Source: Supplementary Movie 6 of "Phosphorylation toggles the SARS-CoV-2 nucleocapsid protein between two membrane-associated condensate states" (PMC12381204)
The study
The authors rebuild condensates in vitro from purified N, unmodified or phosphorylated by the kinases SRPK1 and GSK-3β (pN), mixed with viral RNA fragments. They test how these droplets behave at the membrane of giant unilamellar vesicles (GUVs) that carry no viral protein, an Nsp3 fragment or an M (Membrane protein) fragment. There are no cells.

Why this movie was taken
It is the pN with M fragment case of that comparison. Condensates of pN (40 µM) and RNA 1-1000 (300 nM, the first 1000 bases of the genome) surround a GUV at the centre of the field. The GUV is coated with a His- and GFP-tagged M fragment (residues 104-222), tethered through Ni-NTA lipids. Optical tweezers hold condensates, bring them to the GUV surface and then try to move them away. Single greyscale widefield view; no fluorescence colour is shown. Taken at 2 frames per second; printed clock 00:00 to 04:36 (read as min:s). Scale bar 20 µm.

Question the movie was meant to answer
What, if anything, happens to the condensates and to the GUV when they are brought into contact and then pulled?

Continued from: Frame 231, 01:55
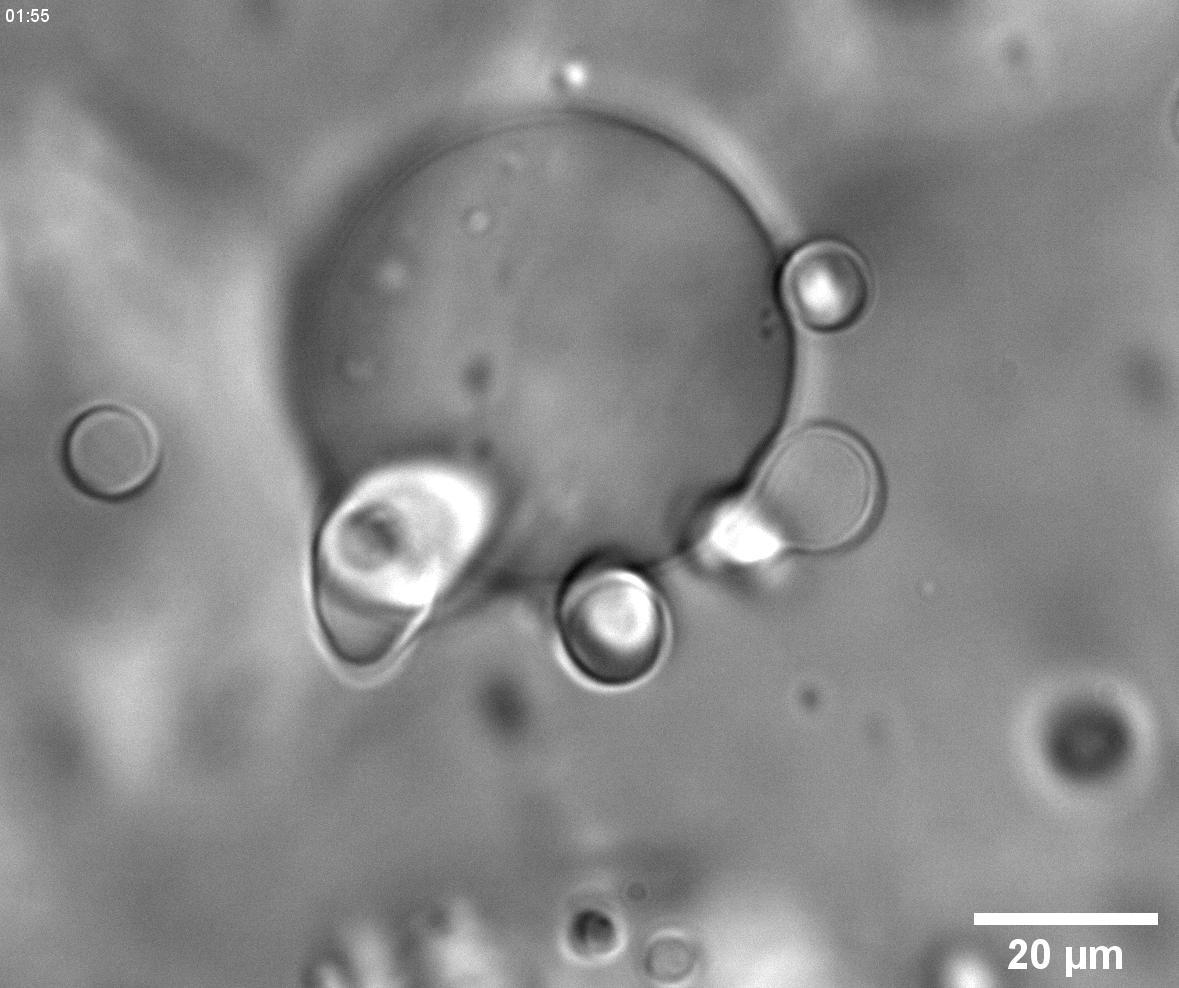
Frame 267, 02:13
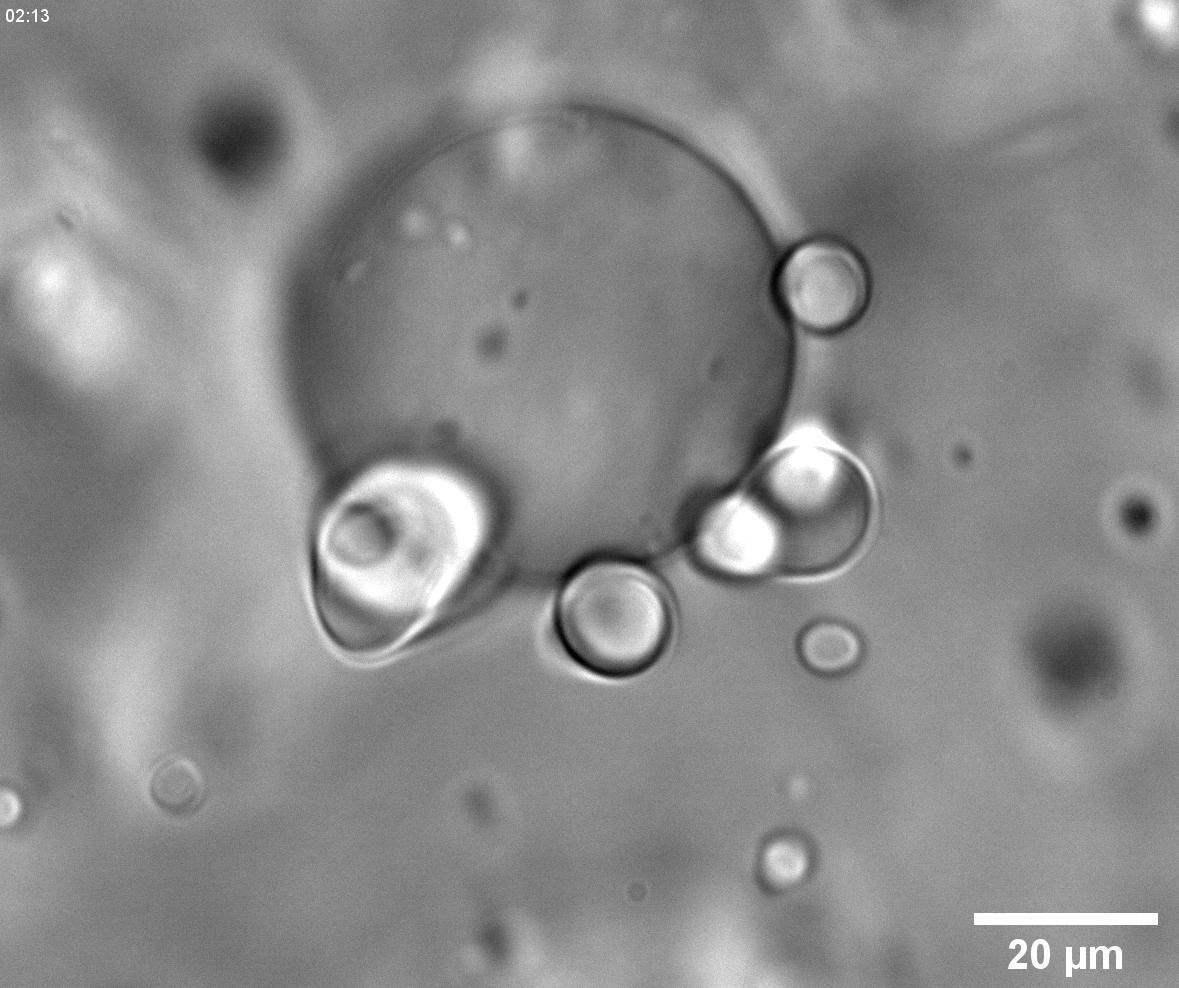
The pN-RNA condensates at the M-coated membrane keep coalescing with one another, while nothing spreads along the GUV. On the right flank, the joint between the large and small condensates widens from about 7 µm at 01:51 to between 9 and 10 µm by 02:12, and its outer edge becomes a smooth curve. A slowly filling neck is what surface tension should produce between two viscous droplets. The thin-rimmed body is the same 13 to 14 µm condensate that was brought to the flank earlier, seen here with low contrast.

A third body joins that pair: a defocused bright droplet drifts across the GUV's projection from about 02:01, overlaps the large condensate by 02:06, and stays at its upper edge. It stops where free droplets keep moving, so it has probably been captured, by the trap or by contact.

The lower droplet relaxes from a slight oval to a nearly round body about 12 µm wide, as surface tension would drive after its earlier capture of material. Another defocused droplet sits beside it from 01:58 and then fades, so a further capture is possible but not shown. The composite's pouch shortens slightly, and a thin edge runs from it toward the GUV rim, perhaps a film or fold. All contacts hold and the GUV stays round, but no clear pull tests adhesion here.

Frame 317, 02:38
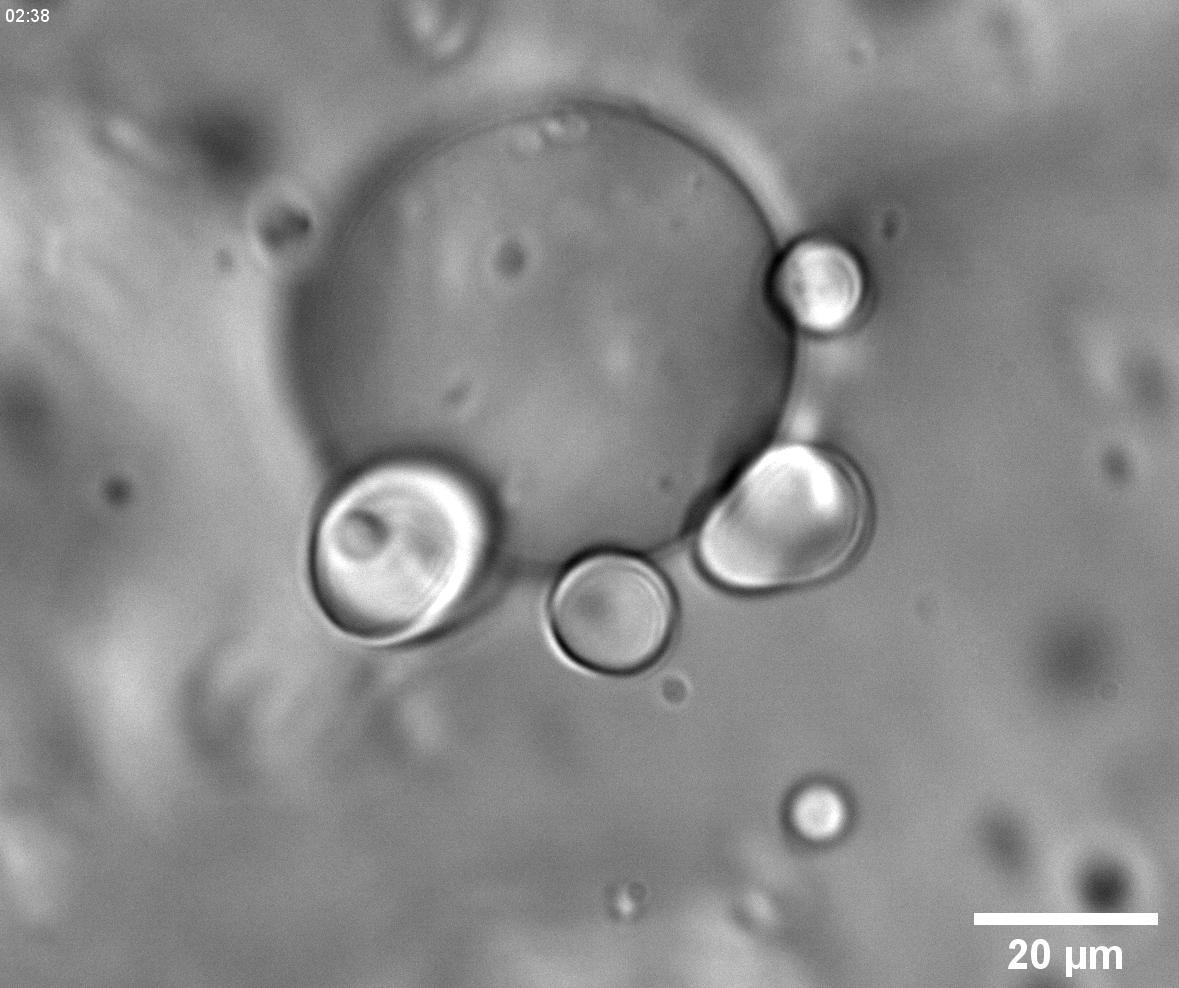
The pN-RNA condensates on the right flank go on merging, which supports a fluid interior. The newly captured bright body and the small condensate, separate at 02:13, meet by about 02:21, and the notch between them fills until by 02:38 the whole group forms one bean-shaped body about 20 µm long. Rotation could contribute to the changing pattern of bright patches, but the outline itself has lost its neck. Surface tension probably drives this, slowed by high viscosity or by the traps. In other work, phosphomimetic N makes droplets with RNA fuse faster than unmodified N (PMC7820290), but here even the phosphorylated form takes tens of seconds at this size. A thin outer crescent remains, most likely the outer part of the large condensate seen beyond the brighter, overlapping ones.

The composite at the lower left rounds up in parallel, its pouch shrinking until its outline is nearly oval, as expected if its lobes are relaxing into each other. A free droplet also reaches the rim above the right-hand group by 02:34.

The merged body's GUV-facing side is flattened, but the GUV stays round. Contact is broad there, yet without a pull, adhesion strength remains untested.

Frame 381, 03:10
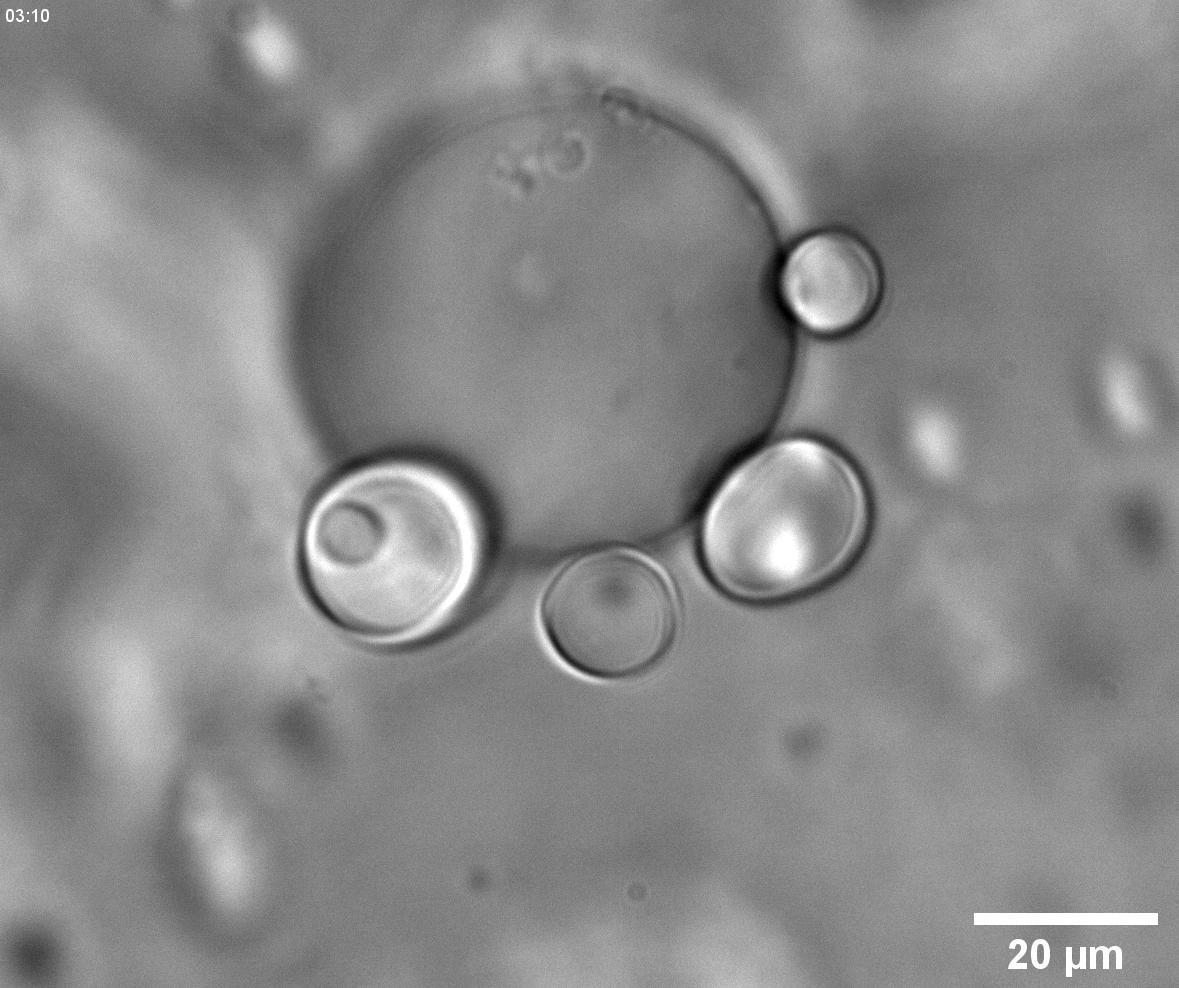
The merged pN-RNA body on the right flank keeps relaxing like a viscous liquid while it takes on more droplets. Its outline goes from bean to lobed oval by 02:43, the outer notch fades over roughly the next 10 s, and by 03:10 it is a smooth, still slightly elongated oval about 20 µm long. The slow finish suggests high viscosity or continued trapping. A bright drifting droplet meets its outer edge at about 02:47, appears within the outline by 02:50 and then stays as a bright patch at the end nearest the upper condensate. A second arrives from below and becomes a patch near the lower edge by about 02:59. Both stop where free droplets would drift on, so they are probably captured, docked above or below or not yet fused.

The lower condensate probably absorbs a small droplet: one touches it at 02:43, leaves a slight bump at 02:48, and the bump is almost gone by 02:54. It has reached about 14 µm across, so repeated captures are enlarging it, independent of M binding. Its paler interior and weaker cap could reflect a depth change. The composite is now nearly round, its inclusion more sharply outlined, consistent with further relaxation or rotation.

All four bodies remain at the round GUV without visible spreading along its rim. No clear pull occurs, so their adhesion remains untested here.

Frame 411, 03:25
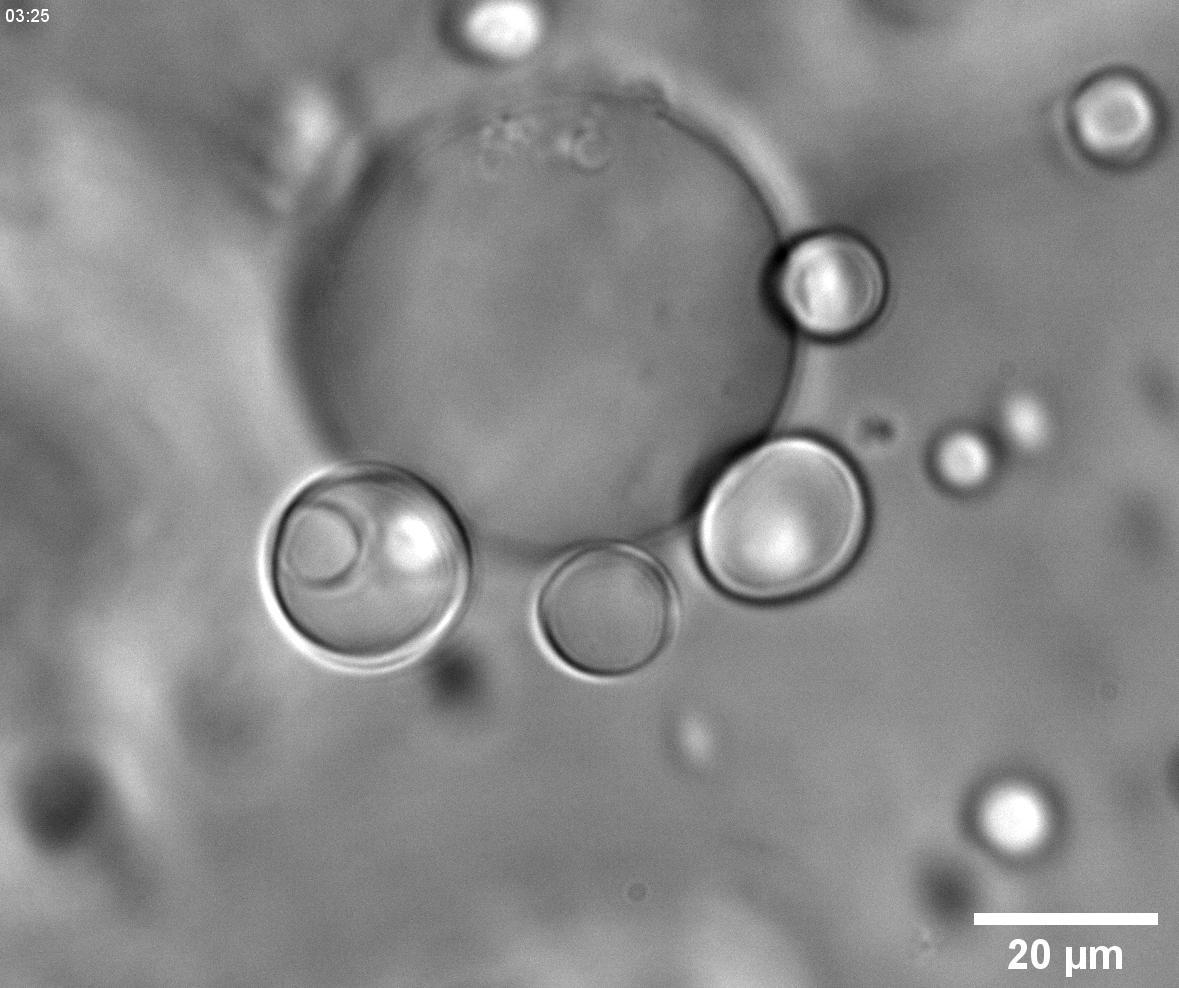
The composite body at the lower left begins to move in the trap, but it does not clearly detach from the M-coated GUV. It holds its place until just before 03:25, then shifts roughly 2 µm outward within half a second. Its edge contrast reverses and the dark halo toward the GUV disappears, so it also changed depth; its larger apparent width need not mean growth. A change this abrupt fits a trap move better than relaxation or flow. The body still overlaps the vesicle's expected outline, and no tether or lasting dent is visible. This may be the start of a pull, but adhesion is not yet settled.

A bright patch appears on the body's GUV-facing side by 03:20 and persists opposite the round inclusion. That could be a second internal domain, captured material or lensing after rotation. The inclusion remains distinct, which argues against complete mixing.

The right-flank condensate stays slightly oval, so its rounding has nearly stalled, perhaps under trap or contact forces. A free droplet crosses the GUV in projection and emerges above it uncaptured, though at an uncertain depth. The other contacts hold.

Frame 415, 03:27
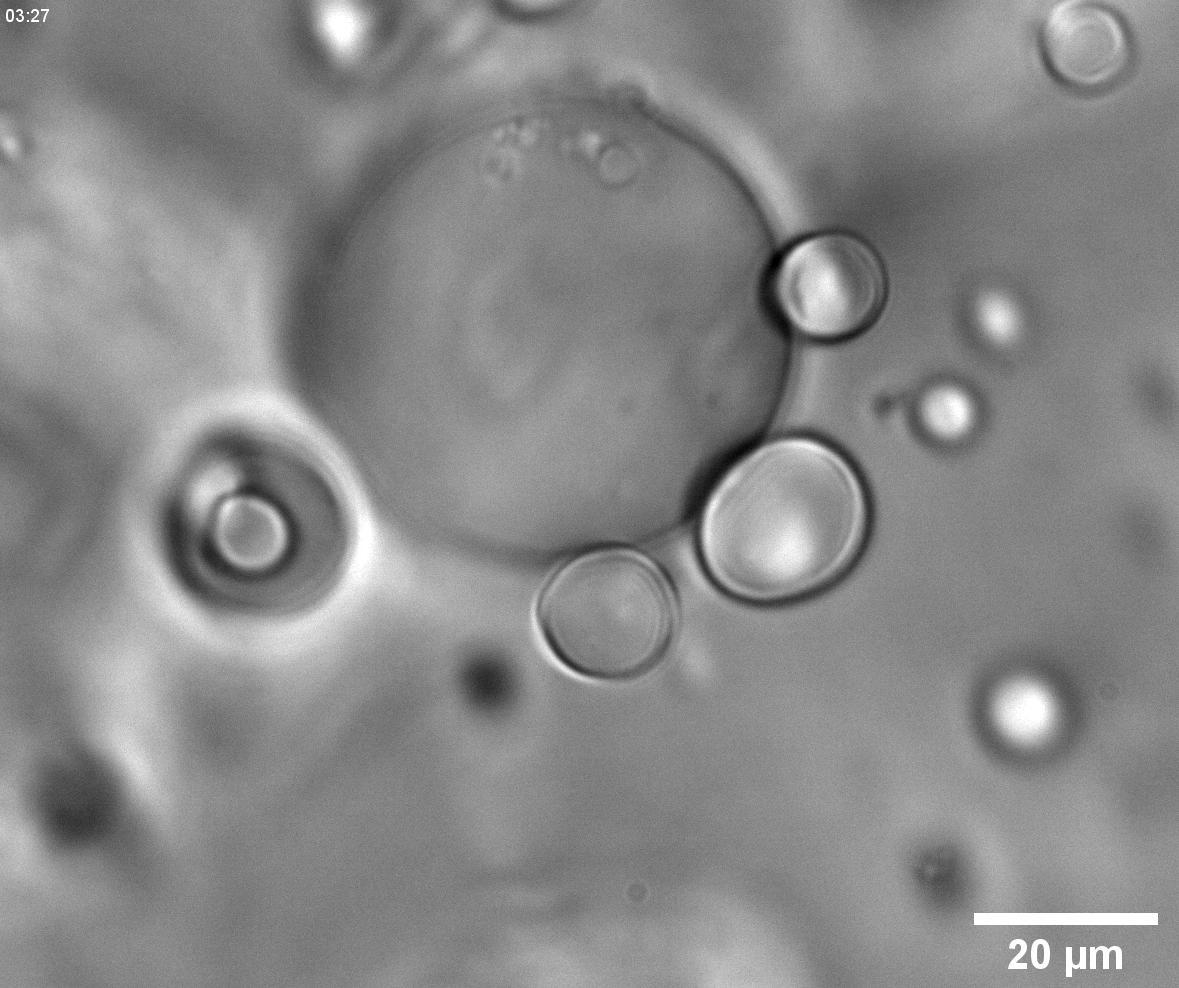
The composite body now slides off the M-coated GUV, so its contact is reversible too. In just under 2 s it travels roughly 13 µm, partly along the rim and partly outward, until its edge about meets or just clears the vesicle's outline. The exposed membrane keeps a smooth arc with no visible tether, dent or residue, as expected for weak pN-M attachment. Defocus and a bright halo leave a remaining touch or separation in depth possible. A trap pull is likely, because nearby free droplets mostly drift in other directions, but local flow is not excluded.

The body probably turns as it goes. The bright patch of 03:25 sharpens into a second round inclusion about 8 µm wide, while the first blurs and ends up partly hidden behind it. This favours two discrete internal domains over simple lensing, and they stay separate, perhaps because of a membrane or immiscible phases. The other three condensates keep their contacts.

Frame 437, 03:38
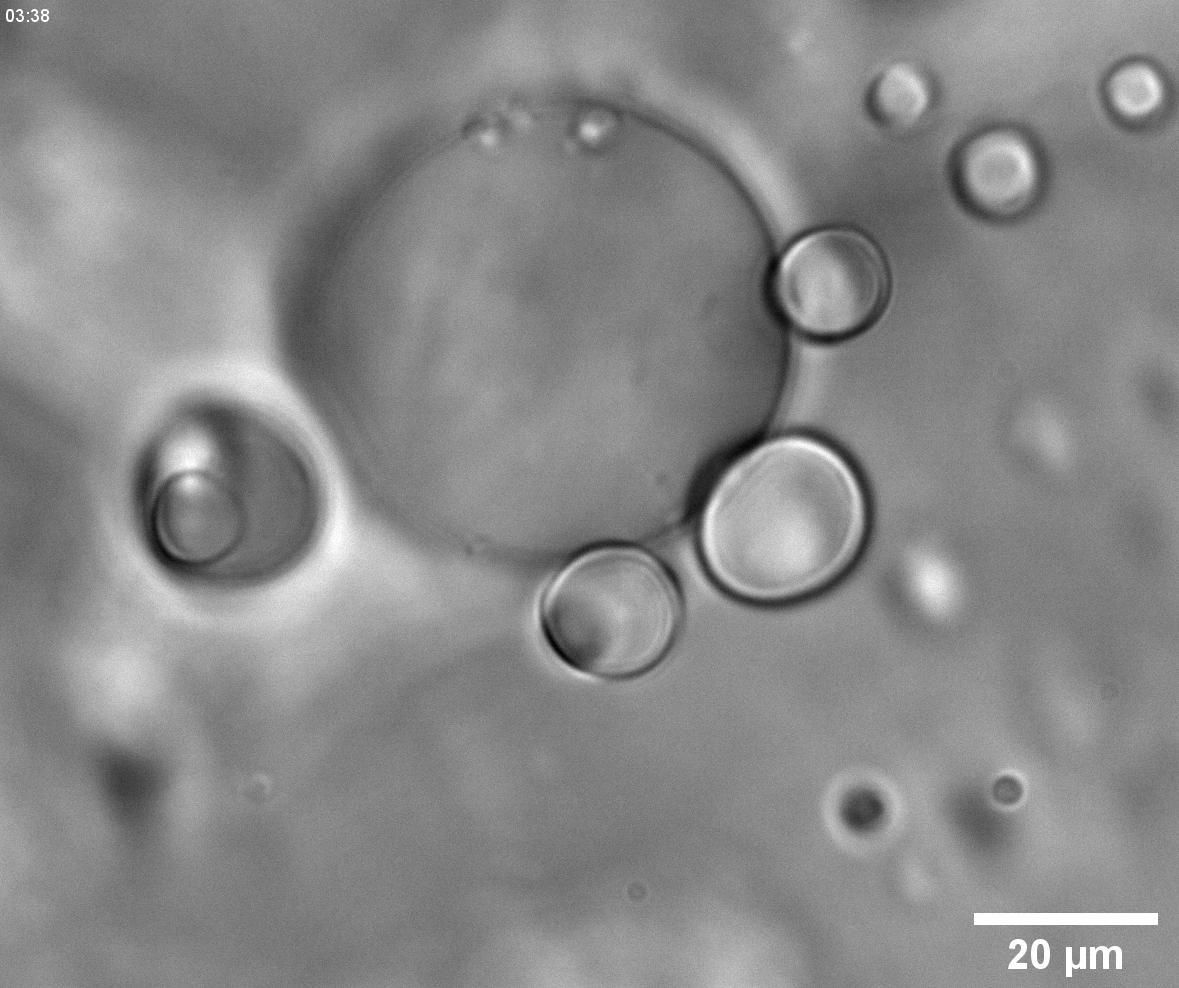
The composite body stops beside the M-coated GUV instead of being drawn farther away. It travels about 4-5 µm along the flank by 03:29, comes partway back by 03:30, then stays put through 03:38 while free droplets drift past, so a trap probably holds it. Its bright halo hides whether it has touched the membrane again, but neither surface flattens or wets the other. The body also finishes turning by about 03:30: the two inclusions now sit side by side at the edge away from the GUV. They remain distinct, so the boundary or immiscibility separating them is stable on this timescale.

The lower pN-RNA condensate probably captures a droplet. A dark, defocused one drifts in, meets its outer edge by 03:29, and persists from 03:30 as a dark patch within its outline. With no clear growth, docking above or below is as likely as fusion. The upper and lower right condensates keep their shapes and contacts.

